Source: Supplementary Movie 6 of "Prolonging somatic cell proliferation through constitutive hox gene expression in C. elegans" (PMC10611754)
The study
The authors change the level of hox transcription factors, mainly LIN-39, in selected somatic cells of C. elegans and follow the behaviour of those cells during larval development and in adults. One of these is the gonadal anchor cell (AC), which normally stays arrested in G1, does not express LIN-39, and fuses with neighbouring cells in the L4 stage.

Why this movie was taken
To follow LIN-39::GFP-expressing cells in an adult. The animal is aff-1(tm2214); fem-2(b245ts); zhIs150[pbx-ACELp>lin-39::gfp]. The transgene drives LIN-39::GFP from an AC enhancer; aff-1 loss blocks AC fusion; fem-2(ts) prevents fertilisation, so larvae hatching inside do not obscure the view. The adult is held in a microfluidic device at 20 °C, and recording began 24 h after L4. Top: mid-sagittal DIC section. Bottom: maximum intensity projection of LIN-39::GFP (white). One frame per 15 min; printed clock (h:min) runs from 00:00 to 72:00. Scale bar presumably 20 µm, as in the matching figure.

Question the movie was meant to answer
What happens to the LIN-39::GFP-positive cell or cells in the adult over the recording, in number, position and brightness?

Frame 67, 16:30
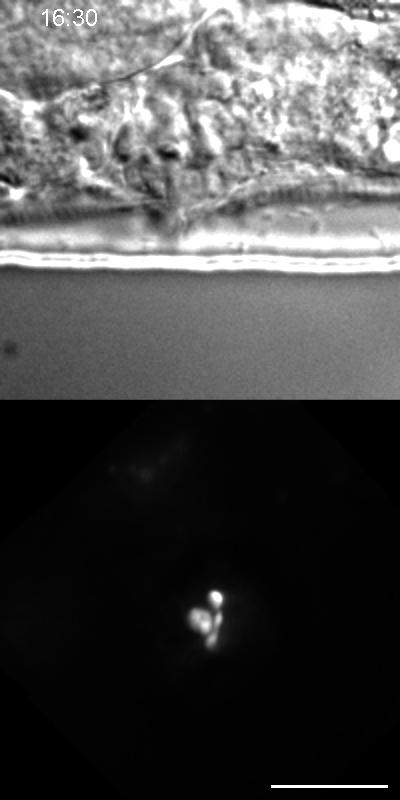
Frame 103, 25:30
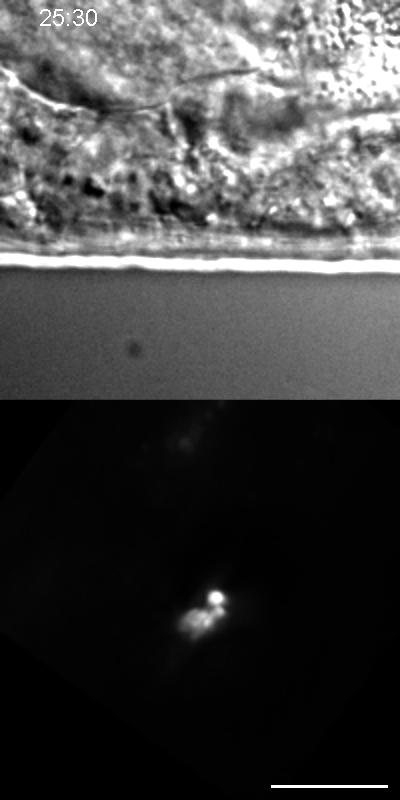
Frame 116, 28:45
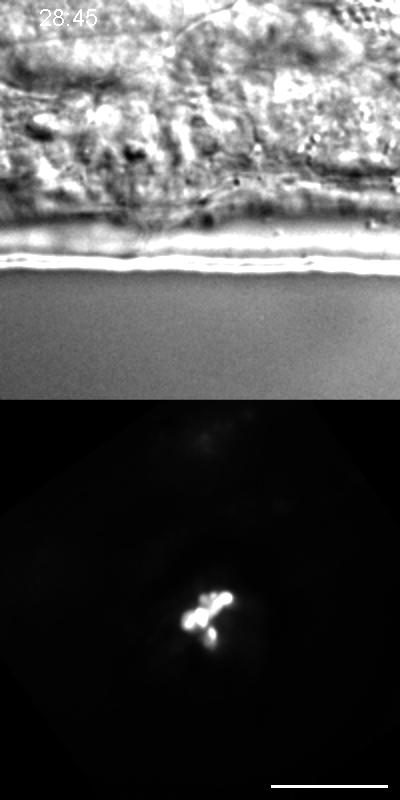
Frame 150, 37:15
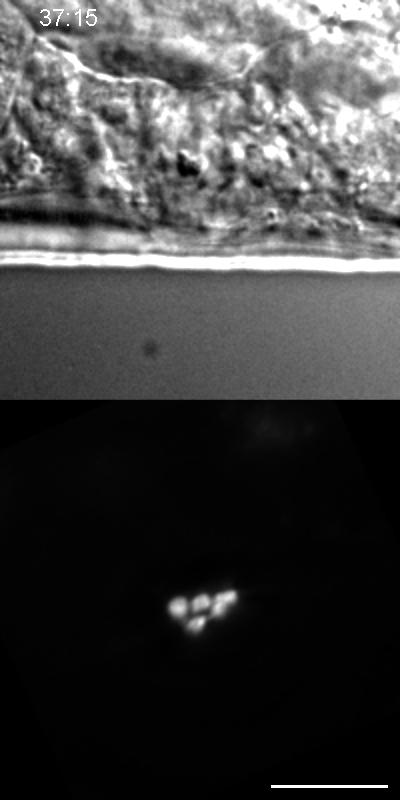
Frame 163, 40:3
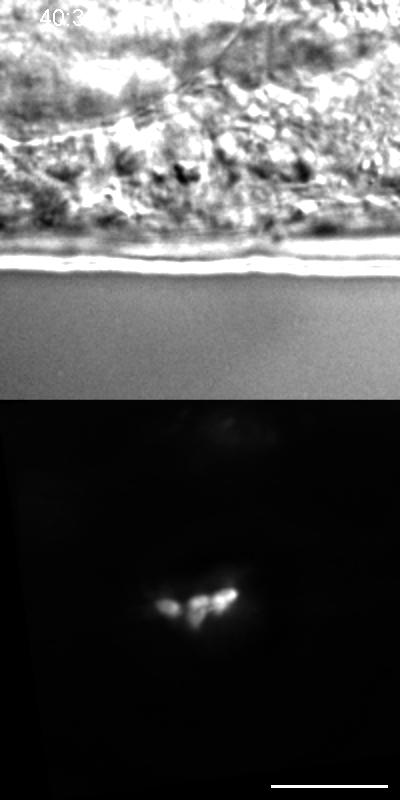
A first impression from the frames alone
All positive nuclei in the adult release LIN-39::GFP together and rebuild together inside one outline. Compact nuclei at 26:00 give way at 26:15-26:45 to diffuse signal filling one sharply bounded outline of about 13 by 9 µm, and compact nuclei are back by 27:00. DIC tissue and the dorsal patch stay clear, so defocus is a poor explanation. The AC normally stays arrested in G1 and C. elegans adult somatic tissue is essentially non-dividing, so a mitosis-like event about two days after L4 is striking. Synchrony within one outline suggests shared cytoplasm although AFF-1 is absent. That could come from failed cytokinesis or from fusion by another route such as EFF-1.

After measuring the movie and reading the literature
Adult worm cell nuclei dissolve and reform together
In one adult worm whose anchor cell was forced to make the Hox protein LIN-39, the cluster of about four or five glowing nuclei spilled its protein into one outline within half an hour and came back as more pieces, which looks like one shared round of nuclear division, though whether the nuclei share a cell is untested.

Two tests the interpretation needs cannot be run: there is no chromatin or envelope marker to prove mitosis, and no membrane marker to prove shared cytoplasm. What follows concerns one event in one animal.

For 26 h this adult carries a stable cluster of about four or five LIN-39::GFP nuclei at the vulva. At 26:15 the compact signal begins to spread; by 26:45 it fills one smooth outline about 12 by 8 um; at 27:00 compact bright bodies are back. These three frames are the three largest excursions in half-maximum radius in the whole film, and the dark gap between the two main masses fills progressively. Real defocus frames gain a wide halo around an unchanged core; here the body grows, while the dorsal patch and DIC stay as before. Release is staggered, so the nuclei are near-synchronous.

Mitosis remains the best explanation, at about 75-80%. More bodies, some small, appear directly afterwards under all six counting settings, and the authors report adult division in this strain and MCM-4 in LIN-39-positive adult nuclei. Two results count against it. The lasting gain in bodies is small and far from a doubling. And an undoubted single-nucleus division in Movie 4 hardly disperses the marker at 15 min sampling, so the adult event is longer and more complete. A temporary rupture or export is a live rival.

Shared cytoplasm is undecided, at about 40%. Tight timing after a day of quiet and one convex outline favour it; a residual dip at 26:30 and the blindness of a projection to membranes do not. Movie 4 frame 96 is a possible second case, but its halo does not exclude focus or movement, and Movie 5 shows nothing similar. EFF-1 is untested.

The paper already reports adult AC division from this movie, in 3 of 7 animals. Fig. 5B steps from 15 min to 27:45, over the dispersal, and marks about 3, 4, 5 and 7 nuclei. I see one collective event and no later rise in counts, but quiet single divisions could escape detection. In the passages and peer review pages I read, synchrony or shared cytoplasm is not mentioned. The nearest opened relative outside the paper is programmed binucleation of larval gut.

What is left as new is narrow: the dispersal is collective. A membrane plus histone marker, filmed every 1-2 min, would decide it.

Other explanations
1) Separate touching AC daughters dividing in near-synchrony: about 38%. For: sister cells can divide close together (general knowledge), a LIN-39 level threshold could trigger them together, residual dip at 107. Against: tight timing after 26 h of quiet. Not separable without a membrane marker.
2) Non-mitotic release (rupture, stress, temporary export) with recovery: about 18-20%. For: the lasting count gain is small, and the event lasts longer than the control mitosis in Movie 4. Against: new arrangement and extra small bodies; no second episode in the following 45 h.
3) Defocus, motion or display scaling: under 3%, rejected by halo, dorsal patch and DIC.
4) Two successive ordinary rounds in this animal, one possible reading of Fig. 5B: about 15%. I see one dispersal, but the Movie 4 control shows a single-nucleus division can pass with almost no dispersal at 15 min sampling, so quiet later divisions cannot be ruled out. Blob counts do not rise further after frame 116.

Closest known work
Nearest: PMC10611754 (source, opened): adult AC division already reported from this movie. Left as new: that the dispersal is collective, within 15-30 min, in one outline (1 event).
PMC9129049 (opened, keyword passages): programmed larval intestinal endomitosis, one nucleus to two without cell division. Same: C. elegans somatic nuclear division without cell division. Differs: larval, programmed, gut.
PMC7117773 (opened, keyword passages): egl-43 prevents AC proliferation; larval, no hits for multinucleate or cytokinesis.
Abstracts or openings only: PMC10691804, PMC9751802, PMC7815685 (larval AC proliferation versus invasion), PMC3941528 (synchronised larval intestinal nuclear division).
Eight searches, openly licensed papers only; no paper on adult AC synchronous mitosis found.

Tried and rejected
Went against or failed: (a) positive control, Movie 4 frame 28, an undoubted division with almost no dispersal, weakens the mitosis reading and the claim of no later divisions; (b) Movie 4 frame 96 downgraded from probable to possible after the halo test; (c) lasting blob-count gain is small and filter-dependent; (d) Movie 5 shows no collective event.
Not used: Gaussian blurring of 104, 105 or 109 as a model left 7-14% residual for event frames and 13-16% for true defocus frames, so blurring alone fitted the event no worse than real defocus and does not discriminate. Edge width gave no values. Summed projection intensity is not a mass balance, as nuclei saturate. Before/after brightness comparison to test mixing failed through saturation. Movie 5 automated radius outliers are motion and gut signal.
My first report said later counts rise by nuclei moving apart; the measured counts do not rise, so that is withdrawn.

